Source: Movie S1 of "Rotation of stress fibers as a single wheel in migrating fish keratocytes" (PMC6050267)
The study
Keratocytes are wound-healing cells of fish skin that crawl on flat surfaces. The authors cultured them from scales of the Central American cichlid Theraps nicaraguense, separated them into single cells with trypsin-EDTA, and studied how the actin cytoskeleton, in particular the stress fibers in the cell body, is arranged and what it contributes to crawling.

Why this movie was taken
It is the introductory view of a migrating keratocyte, before the fluorescence, drug and laser experiments. It shows one live cell, with no treatment mentioned, in a single panel by differential interference contrast (DIC); there is no fluorescent marker, and light and dark shading reflects optical gradients, not a labelled molecule. The paper names two parts in the matching still image: the lamellipodium (the thin, crescent-shaped sheet) and the cell body (the thicker, spindle-shaped part). Playback is 30 times faster than real time; the frame interval is not stated, and the frames have no clock or scale bar.

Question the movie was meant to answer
How do the position and overall outline of a single keratocyte behave over time as it crawls?

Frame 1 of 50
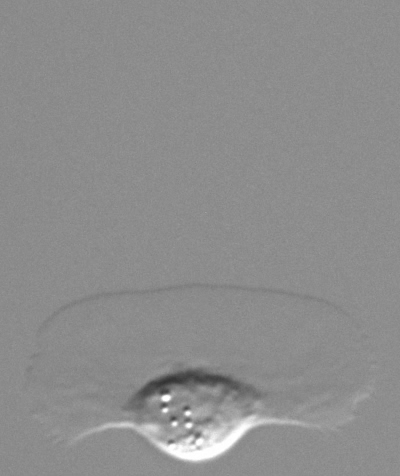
This fish-skin keratocyte is already fully polarized, with a broad, thin lamellipodium facing open substrate and a thick cell body at the rear. In keratocytes generally, actin polymerizes against the membrane all along the front, and the branched network pushes the membrane forward while adhesions hold it to the substrate. Toward the rear the network is disassembled, and myosin II contracts the actin there, notably in bundles running across the cell body, pulling the sides inward and helping the rear detach. Steady crawling requires these processes to balance, so the movie asks whether the cell can advance while keeping its outline.

A single frame cannot show motion, but the architecture predicts travel toward the lamellipodial side. The leading edge is one smooth, shallow arc without ruffles or deep notches, suggesting fairly even protrusion across the front. The lamellipodium gives almost no DIC contrast behind that edge, as expected of a uniformly thin sheet, whereas the cell body has steep optical gradients and contains several refractile granules, probably vesicles or lipid droplets. The rear margin curves into the two lateral wings, whose ragged tips probably mark adhesions under tension or being released. The stress fibers themselves cannot be identified here.

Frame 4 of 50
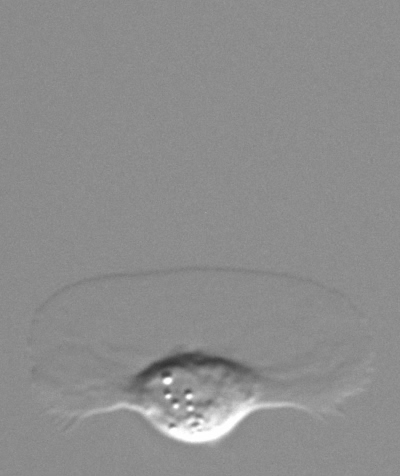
The keratocyte is now seen crawling, confirming the predicted direction: the leading edge, cell body and rear margin advance by nearly the same distance, at a steady pace, while the crescent keeps its width and depth. Protrusion and rear retraction are therefore matched over this interval, probably because actin assembly at the front is offset by disassembly and myosin-driven contraction behind, with membrane tension helping to couple the two ends.

The wings adjust less uniformly. Their rear tips fray into short, combed strands, and faint streaks become clearer in the sheet beside the cell body. These are probably retraction fibers at adhesions that release late, and folds or actin bundles under lateral tension; DIC cannot distinguish between the latter two.

Most granules travel with the cell body in nearly the same arrangement, with slight shifts between neighbours. Cell-body rolling has been proposed in other keratocyte work, but these shifts are too small to test it here.

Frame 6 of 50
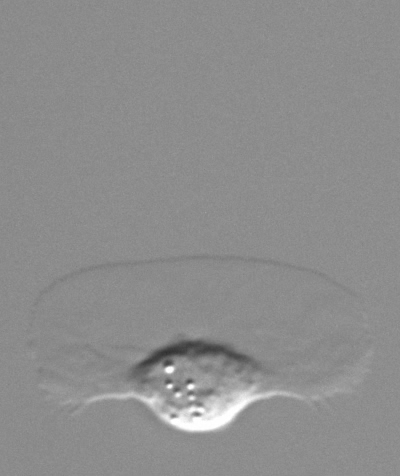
The keratocyte keeps crawling at the same pace, and its parts remain coupled: leading edge, cell body and rear margin again advance by almost equal distances, in two similar steps, while the crescent's depth and width barely change. Actin assembly at the front is therefore still matched by retraction behind, which strengthens the earlier reading of a sustained balance rather than a brief coincidence.

The rear margin between cell body and wings keeps its shape and simply travels with the body. Only the wing tips change, trailing short strands that are replaced or moved forward with the cell, so any anchoring there is probably short-lived. This fits contractile actin drawing the margin up steadily while adhesions at the tips release late, although DIC shows neither myosin nor adhesions.

The granules travel with the cell body in nearly the same pattern, so its contents show no clear circulation or rolling over this short interval.

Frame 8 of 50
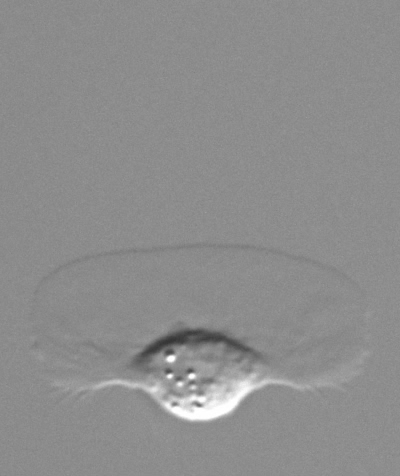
The keratocyte continues to glide without changing its overall outline: the leading edge, cell body and rear margin move forward by nearly equal distances in two similar steps. Assembly at the front thus remains matched to retraction, and the granules show no turnover over this short interval.

The adhesive rear adjusts more locally. On the cell's left wing, the longer trailing strand gives way to shorter, finely combed strands farther forward, probably as old attachments let go and the margin pulls on newer ones. This supports the earlier idea of short-lived anchoring.

The faint streak in the sheet beside the left of the cell body is left almost in place on the substrate at its outer end, which advances only about a fifth as far as the cell, while its middle is carried forward about half as far. This fits other keratocyte work in which lamellipodial actin is nearly stationary on the substrate and flows inward fastest near the myosin-rich rear [PMC3086868]. The streak could be an actin bundle or a fold attached to that network.

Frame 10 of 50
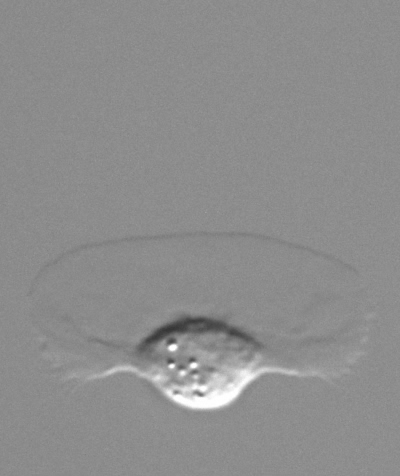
The keratocyte still advances as one unit: leading edge, cell body and rear margin move forward by nearly the same distance, in two even steps, with the crescent's depth preserved. Front assembly and rear retraction therefore remain matched, and the granules keep their arrangement over this interval.

The clearest change is in the sheet beside the left of the cell body, where the faint streak darkens, lengthens and now reaches toward the cell body's flank. Its outer end still lags strongly on the substrate, while the part nearer the body is swept forward more than half as fast as the cell. A structure held by the nearly stationary sheet at one end and gathered in by the rear at the other would behave this way; it could be an actin bundle tightening under myosin-driven tension or a fold. Weaker streaks lie on the opposite side.

Beside the body, the left rear margin begins to bow forward. The right wing's outer edge becomes more serrated, while the left wing's trailing strands end closer to the cell body, probably reflecting unequal local release of adhesions.

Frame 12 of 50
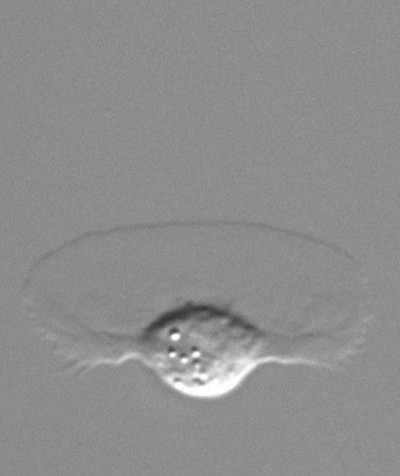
The keratocyte keeps its front and rear in balance: the leading edge, cell body and rear margin again advance by nearly equal distances in two even steps, and the crescent's depth holds. The granules travel in the same pattern, so rolling still has no support.

The junctions between cell body and wings change most. The left streak swings toward a more transverse line because its inner end keeps up with the cell body while its outer end lags. With a matching faint streak on the right, it now lies roughly in line with the cell body's flanks. This favours tension transmitted sideways from the cell body, perhaps through actin bundles, though a membrane fold remains possible. Just behind it, the left rear margin is drawn into a sharper forward kink beside the cell body.

The left wing's outer edge becomes more serrated, so both wings now have toothed edges. Some teeth on the right stay almost in place as the cell advances, as expected if adhesions briefly hold them, although individual teeth cannot be followed with certainty.

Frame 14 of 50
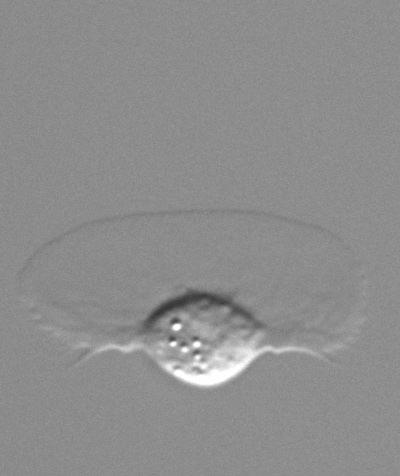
The keratocyte still crawls with front and rear in balance: leading edge and cell body advance by nearly the same distance in two even steps, and the crescent keeps its depth.

What changes is how the rear lets go. On the left wing, the sharp kink beside the cell body slackens: its peak falls behind the body's advance and it spreads outward into two low humps with a dip between them. The right margin also becomes gently scalloped, while the outermost strands on both sides lag and splay backward. Probably the inner attachments are giving way one after another, so that contractile pull is spread along more of the margin and borne increasingly by adhesions at the wing tips. The kink was therefore a passing step in release.

The streaks flanking the cell body become fainter and more diffuse. If they are folds or actin bundles under tension, they are short-lived, and the tension reading remains unproven. The granules shift little in this step, but since the start three of the five clearest have slid toward the rear by roughly 7-10% of the body's depth, so the contents are not simply carried along as a fixed block.

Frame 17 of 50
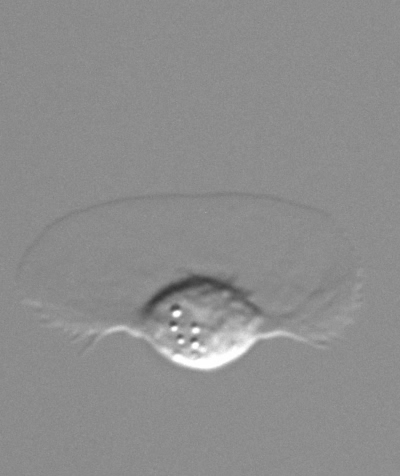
The keratocyte still balances protrusion with retraction: the leading edge and cell body advance by nearly equal distances at an even pace. The front arc flattens slightly at its middle, probably a small local difference in protrusion speed.

Inside the cell body, the granules no longer keep the same pattern. One central granule drops toward the rear by about half the distance the cell advances, two others lag less, and the left one almost keeps up. In other keratocyte work the cell body rolls, carrying particles near the substrate rearward and those near the top forward [PMC12582641]. Granules low in a rolling body could drift this way, but so could granules in cytoplasmic flow or jostling individually, and DIC gives no height.

At the rear, the dip in the left margin fills in and the margin outpaces the cell body, forming a single arch, while several fine strands splay behind the wing tip and move forward and inward with it. Contractile pull against briefly held adhesions probably continues. The streak on the right strengthens into a curve running from the flank toward the outer sheet, while the left one stays faint, so any lateral tension or folding apparently varies between the two sides.

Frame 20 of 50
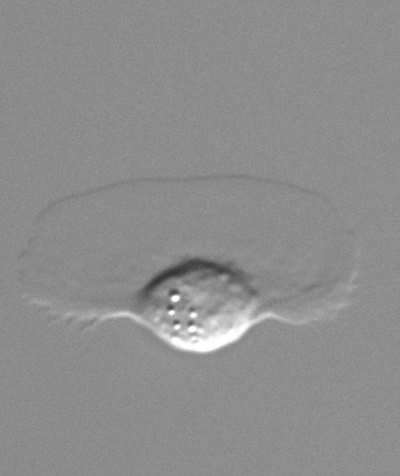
The keratocyte now releases its lagging wing rears while protrusion and retraction stay matched: leading edge, cell body and its rear margin all advance almost equally. On the right wing, the stretched trailing tip pulls in early, leaving a smooth, rounded lobe, and the cell body shifts slightly toward the left wing, as expected if the two wings pull against each other. On the left, the long strands shorten later, and the deep arch flattens as the outer margin catches up. This probably reflects tip adhesions failing under contractile tension, so the arches, like the kink before them, are passing stages of detachment rather than fixed shape.

The left side edge of the lamellipodium changes too, from a smooth arc to a more angular, toothed margin. Protrusion may be stalling there while adhesions hold short segments, keeping the cell from widening. The right streak swings more transverse because its inner end advances while its outer end lags, repeating the left streak's earlier behaviour.

All the clear granules fall behind the body by about a tenth to a fifth of its advance. The central one's fast drop slows, but the drift is now shared, which fits rearward flow or the lower side of a rolling body better than individual jostling.

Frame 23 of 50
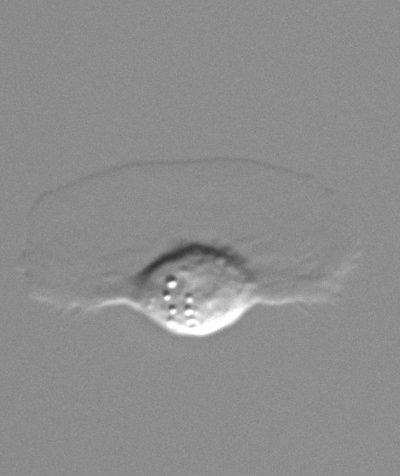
The keratocyte keeps protrusion and retraction matched: leading edge, cell body and its rear margin advance almost equally, in even steps.

The right wing now completes the release that began with its tip. Its rounded rear lobe moves forward farther than the cell body and flattens into a nearly straight margin, leaving only a few thin strands behind. The lobe was thus another passing stage, probably slack membrane and cortex being drawn in once the adhesions let go. The left trailing strands also shorten, but the outermost left corner hardly advances, so it probably still holds to the substrate. The cell body keeps shifting sideways toward this left wing, as if pulled by the side that still holds.

At the front, the left shoulder becomes more angular while the side edge behind it stays toothed, consistent with protrusion continuing in front but stalling at the side. The single right streak fades into several fainter ones fanning from the cell body, with others on the left, so any tension or folding is now spread over more lines.

The granules slide a little farther toward the rear of the body, the largest most clearly, continuing their shared drift.

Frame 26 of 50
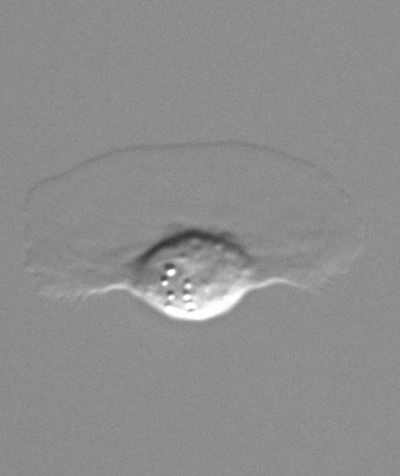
The keratocyte begins another cycle of rear release on its right wing while overall protrusion and retraction stay matched: leading edge, cell body and its rear margin advance by almost equal distances. The nearly straight right margin is drawn into an arch, its inner part outpacing the cell body in successive steps while the outer corner lags. This repeats the earlier left-wing sequence, so straightening was only a pause; probably contractile actin again pulls freed margin forward between the cell body and adhesions farther out.

On the left, the inner margin merely keeps pace. The outermost corner, which had hardly advanced before, now draws inward and slightly forward, suggesting its attachments are slipping or being replaced. The left front shoulder pushes a little outward, so new sheet probably offsets lateral loss at the rear corner.

The largest granule again lags, closing on its neighbour, while the rearmost granules keep pace with the cell body. Since the start, all five clearest granules have slid rearward by a similar 15-19% of the body's depth, so the drift is shared. It would suit the lower side of a rolling body or a rearward flow; none is seen returning forward, so full turnover is not shown.

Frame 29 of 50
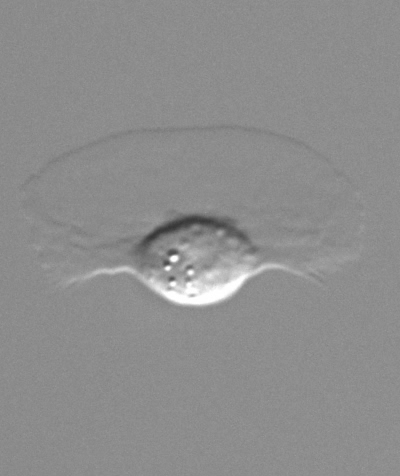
The keratocyte now extends rear release to both wings while protrusion and retraction stay nearly matched: the leading edge advances only slightly farther than the cell body and its rear margin. On the left wing, the formerly flat outer margin draws inward and forward step by step. Its fringe of strands gives way to one tapered tip, closer to the cell body, and the margin between them bows forward. Outer adhesions have probably slipped or failed under contractile tension. The right arch persists rather than deepening, with its outer arm ending in short strands, so the two wings now look more alike. The cell body starts to shift back from the freed left wing toward the right.

At the front, the left shoulder's shallow notch fills into a smoother arc, suggesting locally faster protrusion evened out the edge. In the sheet behind it, curved streaks strengthen, one reaching the cell body's flank, as that wing retracts. On the right, a transverse streak well ahead of the rear stays fixed on the substrate while the whole cell moves past it. It therefore belongs to something anchored to the substrate, most likely the lamellipodial actin network, though a fold held by it is possible.

The granules' rearward drift slows, and the largest no longer lags clearly, so any internal flow or rolling is not steady.

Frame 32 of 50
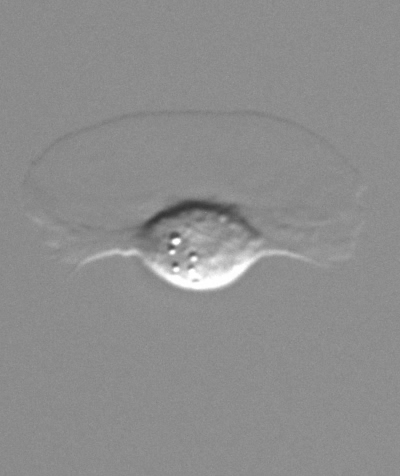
The keratocyte keeps protrusion nearly matched to retraction, but its wings are now in opposite phases of release. On the left, the tapered tip draws inward and moves forward farther than the body, and the margin inside it also outpaces the body, with a small kink beside it. The left tip's adhesions are probably slipping or failing. On the right, the strands that bound the arch also draw forward, so the inner margin smooths into a longer arm, but the outermost rear corner stays at the same place along the direction of travel while sliding inward. That corner is now the most retarded part of the wing, so it probably holds to the substrate and carries the load passed on from the attachments inside it. The cell body shifts toward this holding side.

The right side of the sheet also becomes more angular and toothed. Adhesions may be holding short segments there, as suggested earlier for the left. Streaks spread on this side as the left ones thin toward a single line, so folding or tension again varies between wings.

The largest granule now advances slightly more than the body and the central one slightly less; these small, opposed shifts suggest local jostling or flow and do not establish rolling.

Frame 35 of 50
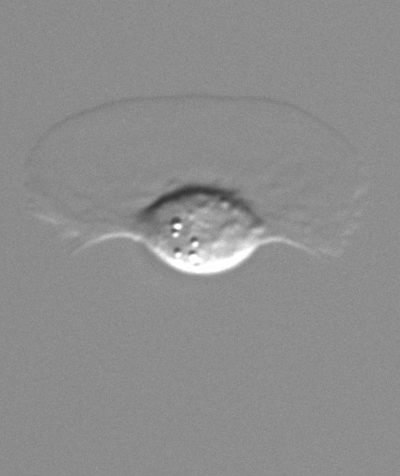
The keratocyte resolves the small left kink while protrusion stays matched to retraction: leading edge, cell body and its rear margin again advance almost equally, in even steps. The kink beside the body fades over successive steps into a smooth arch, whose inner margin slightly outpaces the body, as happened earlier on this wing. A last inner attachment has probably let go, leaving contractile tension to spread along the freed margin. The left tip now roughly keeps pace, so it is no longer holding firmly.

On the right, the outermost rear corner again advances little but keeps moving inward, so the margin inside it tilts rearward, and the toothed side edge becomes more slanted, narrowing toward the rear. Adhesions there are probably slipping inward under lateral tension while protrusion continues ahead.

The left sheet's single line fades into short, weak streaks close to the body, suggesting folding or tension has eased there. The granules travel forward with only slight shifts over this interval.

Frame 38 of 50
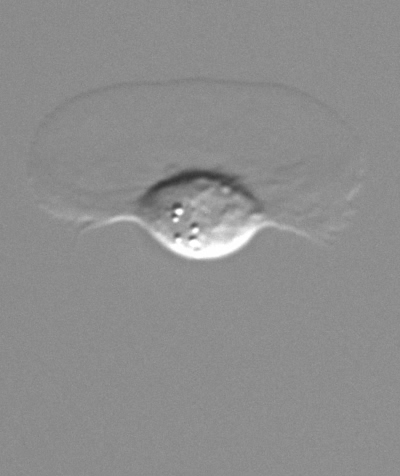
The keratocyte pulls both wing rears inward and narrows slightly while it keeps advancing evenly. The leading edge moves a little farther than the cell body, so the crescent has lengthened front to back by about 2% since the earlier frames. On the left, the inner trailing tip shortens and moves farther forward than the cell body, making the arch shallower, while the outermost fringe lags. The tip's adhesions have probably given way under contractile tension, leaving the outer ones to resist it. On the right, the rear corner again moves inward and lags, and the arch opens into a straighter, sloping margin. A tooth on that side edge lengthens and advances only about a fifth as far as the cell, staying recognizable throughout, as expected if an adhesion holds it.

Transverse streaks strengthen beside both cell-body flanks, so the easing suggested earlier on the left was temporary. The one on the right stays almost fixed on the substrate. Their return alongside narrowing fits renewed lateral tension or folding.

The central granule lags slightly, but its neighbours nearly keep pace.

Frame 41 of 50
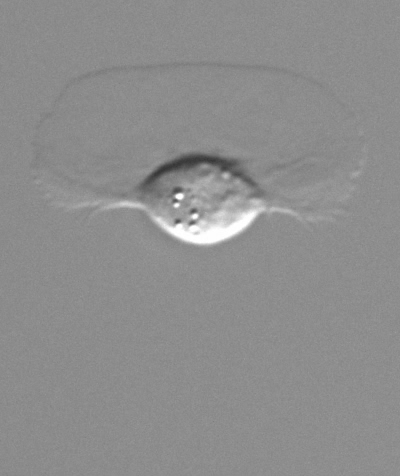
The keratocyte now frees its right rear corner while protrusion stays matched to retraction: leading edge, cell body and its rear margin again advance almost equally, in even steps. The corner, which had lagged, moves forward farther than the cell body, shortening the long sloping margin to a shallow one with a few splayed strands. Adhesions there have probably failed under contractile tension. A small kink remains beside the body, perhaps a late inner attachment. The long side tooth is replaced by shorter ones farther forward, so any anchoring was brief.

On the left, the inner tip keeps pace while drawing inward. The side edge shifts slightly inward and turns toothed below a more angular shoulder, probably as protrusion stalls there and adhesions hold short segments.

The right streaks merge into one line that swings more transverse, its inner end advancing while its outer end barely moves, as in earlier cycles; this suits a fold or actin bundle being pulled by the body.

The granules keep their pattern, without rolling.

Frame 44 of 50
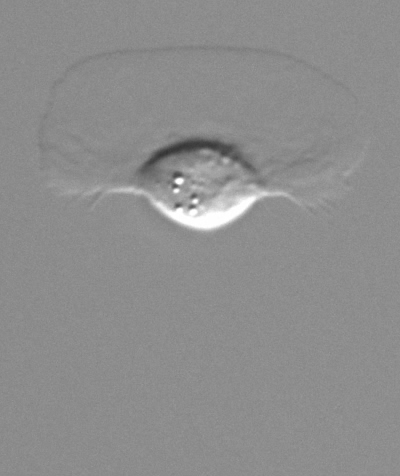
The keratocyte frees the right rear beside its body and draws in its left side, while its front runs slightly ahead of its rear: the leading edge advances about a sixth farther than the cell body and rear margin, bringing the crescent to about 5% longer than at the start. The pace of protrusion has hardly changed, so retraction has probably been slowed a little by rear adhesions. On the right, the small kink smooths into an arch whose inner margin slightly outpaces the body while the outermost strands lag and splay. This supports the earlier reading of a late inner attachment: it has probably let go, and contractile tension now bows the margin toward adhesions farther out. A side tooth there moves inward with little advance, so any adhesion is probably slipping.

The left side edge also shifts inward and becomes steeper and smoother as its shoulder grows squarer. The left inner trailing tip lags and moves inward, sharpening that arch. Wavy streaks strengthen in the sheet behind this narrowing edge, which fits folding under lateral compression, though actin bundles remain possible. The right shoulder pushes slightly outward, so new sheet there partly offsets the loss of width.

The granules keep their places within the body.

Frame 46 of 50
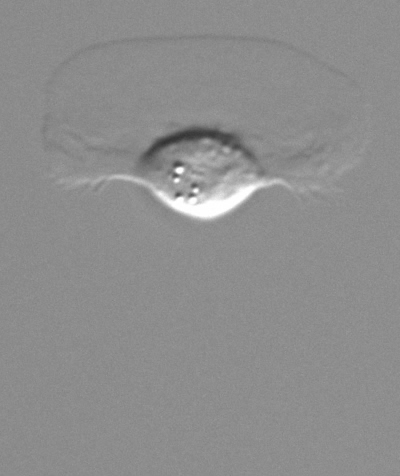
The keratocyte shortens its trailing strands on both wings while protrusion stays matched to retraction: leading edge, cell body, its rear margin and the granules advance almost equally in two even steps, again with no visible rolling.

On the left, the inner trailing tip that had been lagging now moves forward clearly farther than the body, so the sharpened arch becomes shallower. Its adhesions have probably slipped or failed under contractile tension. The outermost fringe advances little and moves inward instead, suggesting slower release there. On the right, the strands bounding the arch also shorten, leaving a smaller arch close to the body and a low fringe outside it.

The left side edge shifts inward again, and the wavy streaks behind it gather into a stronger line reaching toward the body's flank. This recurring link between narrowing and streaks fits folding under lateral compression, although actin bundles under tension remain possible. The right side edge stays rounded and about as far out, so narrowing is mainly on the left.

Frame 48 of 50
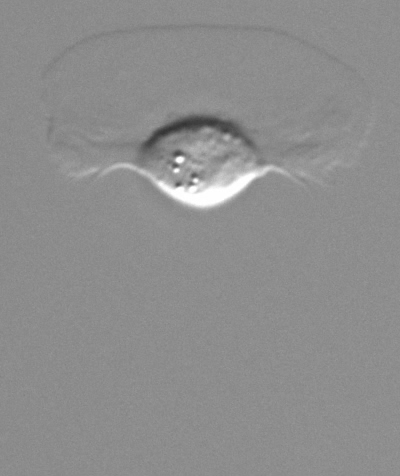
The keratocyte draws in the rear of both wings while protrusion stays matched to retraction: leading edge, cell body, its rear margin and the granules advance almost equally in two even steps, with the granule pattern intact and no rolling.

On the left, the fringe outside the arch, which had been releasing more slowly, now moves mainly inward and thins to a few strands, so its adhesions are probably slipping or failing. On the right, the margin beside the body slightly outpaces it, and the small arch widens into a longer, smooth arm ending in a trailing strand. The freed margin is probably again pulled taut toward remaining outer attachments.

The left side edge keeps moving inward, but the shoulder ahead of it pushes slightly outward and becomes more angular. Continued protrusion there probably replaces some of the width lost behind. The left streak swings nearly transverse as its inner end advances and its outer end lags, repeating earlier cycles; a fold or an actin bundle remains possible.

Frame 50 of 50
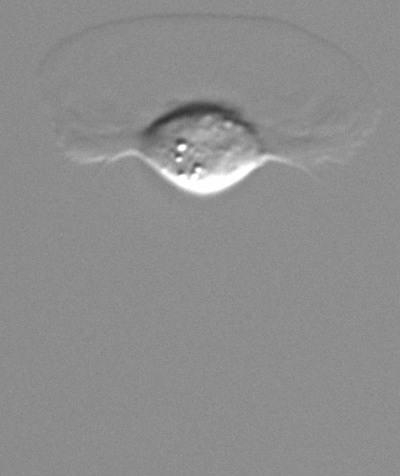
The keratocyte ends the movie still crawling smoothly, and its rear now catches up: the cell body and its rear margin advance nearly a fifth farther than the leading edge, shortening the crescent that had been slightly stretched. Retraction is therefore not locked to protrusion at every moment but makes up its lag within a few frames. Several granules are left slightly behind as the body surges, so their small rearward drift resumes.

On the left wing, the fringe that had been moving mainly inward now moves forward farther than the body, joining the shallower arch in a nearly straight margin. Its outer adhesions have probably given way under contractile tension, which may be what frees the rear to catch up. The neighbouring streak becomes more diffuse, so any fold or tightened actin bundle there is again short-lived. On the right, the inner of two trailing strands disappears and the margin now runs to the outer one, as if tension passed to the next attachment. The right side edge pushes outward and becomes more toothed, so the cell regains a little width.

Across the movie, the cell changes position while largely keeping its crescent outline, even as its wing margins are repeatedly remodelled. DIC shows this coordination but not the actin, myosin or adhesions presumed to produce it.

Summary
The keratocyte crawls by balancing protrusion with retraction. As known from other keratocyte work, actin assembly pushes the thin front forward while myosin-driven contraction and adhesion release bring up the rear. Times are frame numbers, because the interval is unknown.

From frame 1 to 50 the cell travels about 1.5 times its own front-to-rear depth, nearly straight. The front keeps an almost constant pace. The rear slows by about 10-15% around frames 26-44 and catches up at 46-50, so the crescent lengthens by about 5% and then begins to shorten again.

The wings work in cycles. Trailing tips lag, the margin between tip and body arches or kinks forward, then the tip draws in. The left wing does this at frames 12-23; the right releases at 17-23, arches again by 26, and its outermost corner then holds to the substrate while sliding inward until it lets go at 38-41. The left releases again from 26. Adhesions probably fail under tension, a few at a time. Streaks form in the sheet beside the body, stay almost fixed on the substrate, and are swept forward as the rear reaches them. The sides narrow around frames 38-48, mostly on the left at the end, and the right regains a little width by 50.

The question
The keratocyte changes position continuously while its overall outline stays almost constant. Leading edge and cell-body rear travel nearly the same total distance (within 2%), front-to-rear depth stays within about 5%, width varies by less than a tenth, and the broad front arc and central rear bulge persist. Constancy applies to the whole outline: the wing margins and side edges are repeatedly remodelled.

The movie answers this clearly for this cell and period. It covers one cell, without scale or clock, so it gives neither absolute speed nor variation between cells. It does not show which molecules maintain the shape.

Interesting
1. Granules drift rearward within the cell body. All five clearest ones lose about a fifth to a quarter of the body's depth, mostly between frames 1 and 26 and fastest at 14-20, when the drift reaches nearly a fifth of crawling speed. In other work the keratocyte body rolls with its stress fibers, particles near the substrate going rearward and those on top forward [PMC12582641]. The drift fits the lower half of such a roll, but no granule is seen going forward and DIC gives no height, so cytoplasmic flow is also possible. I am confident of the drift, not its cause. Three-dimensional imaging of granules, nucleus and labelled actin would test this.

2. The cell body swings sideways as the wings release out of phase: toward the right in frames 1-14, back left in 14-26 as the right wing lets go, and right again in 26-38 as the left lets go, each time by 2-3% of cell width. The body seems pulled toward the side that still holds, yet the cell keeps going straight. Confidence is moderate; traction-force microscopy with an adhesion marker in many cells would test it.

3. The sheet beside the body is nearly stationary on the substrate well ahead of the rear and speeds up to the cell's own speed close to the rear margin, on both sides. Streaks turn transverse for this reason, since the inner end is swept up first (frames 10-12, 17-20, 38-41, 46-48). This fits a treadmilling actin network that is gathered in at the myosin-rich rear, where other work finds inward flow fastest [PMC3086868]. Actin-labelled cells in the same study show bundles in similar places, so actin bundles are plausible, but folds are not excluded. Imaging membrane and actin together, with local laser cutting, could separate them.

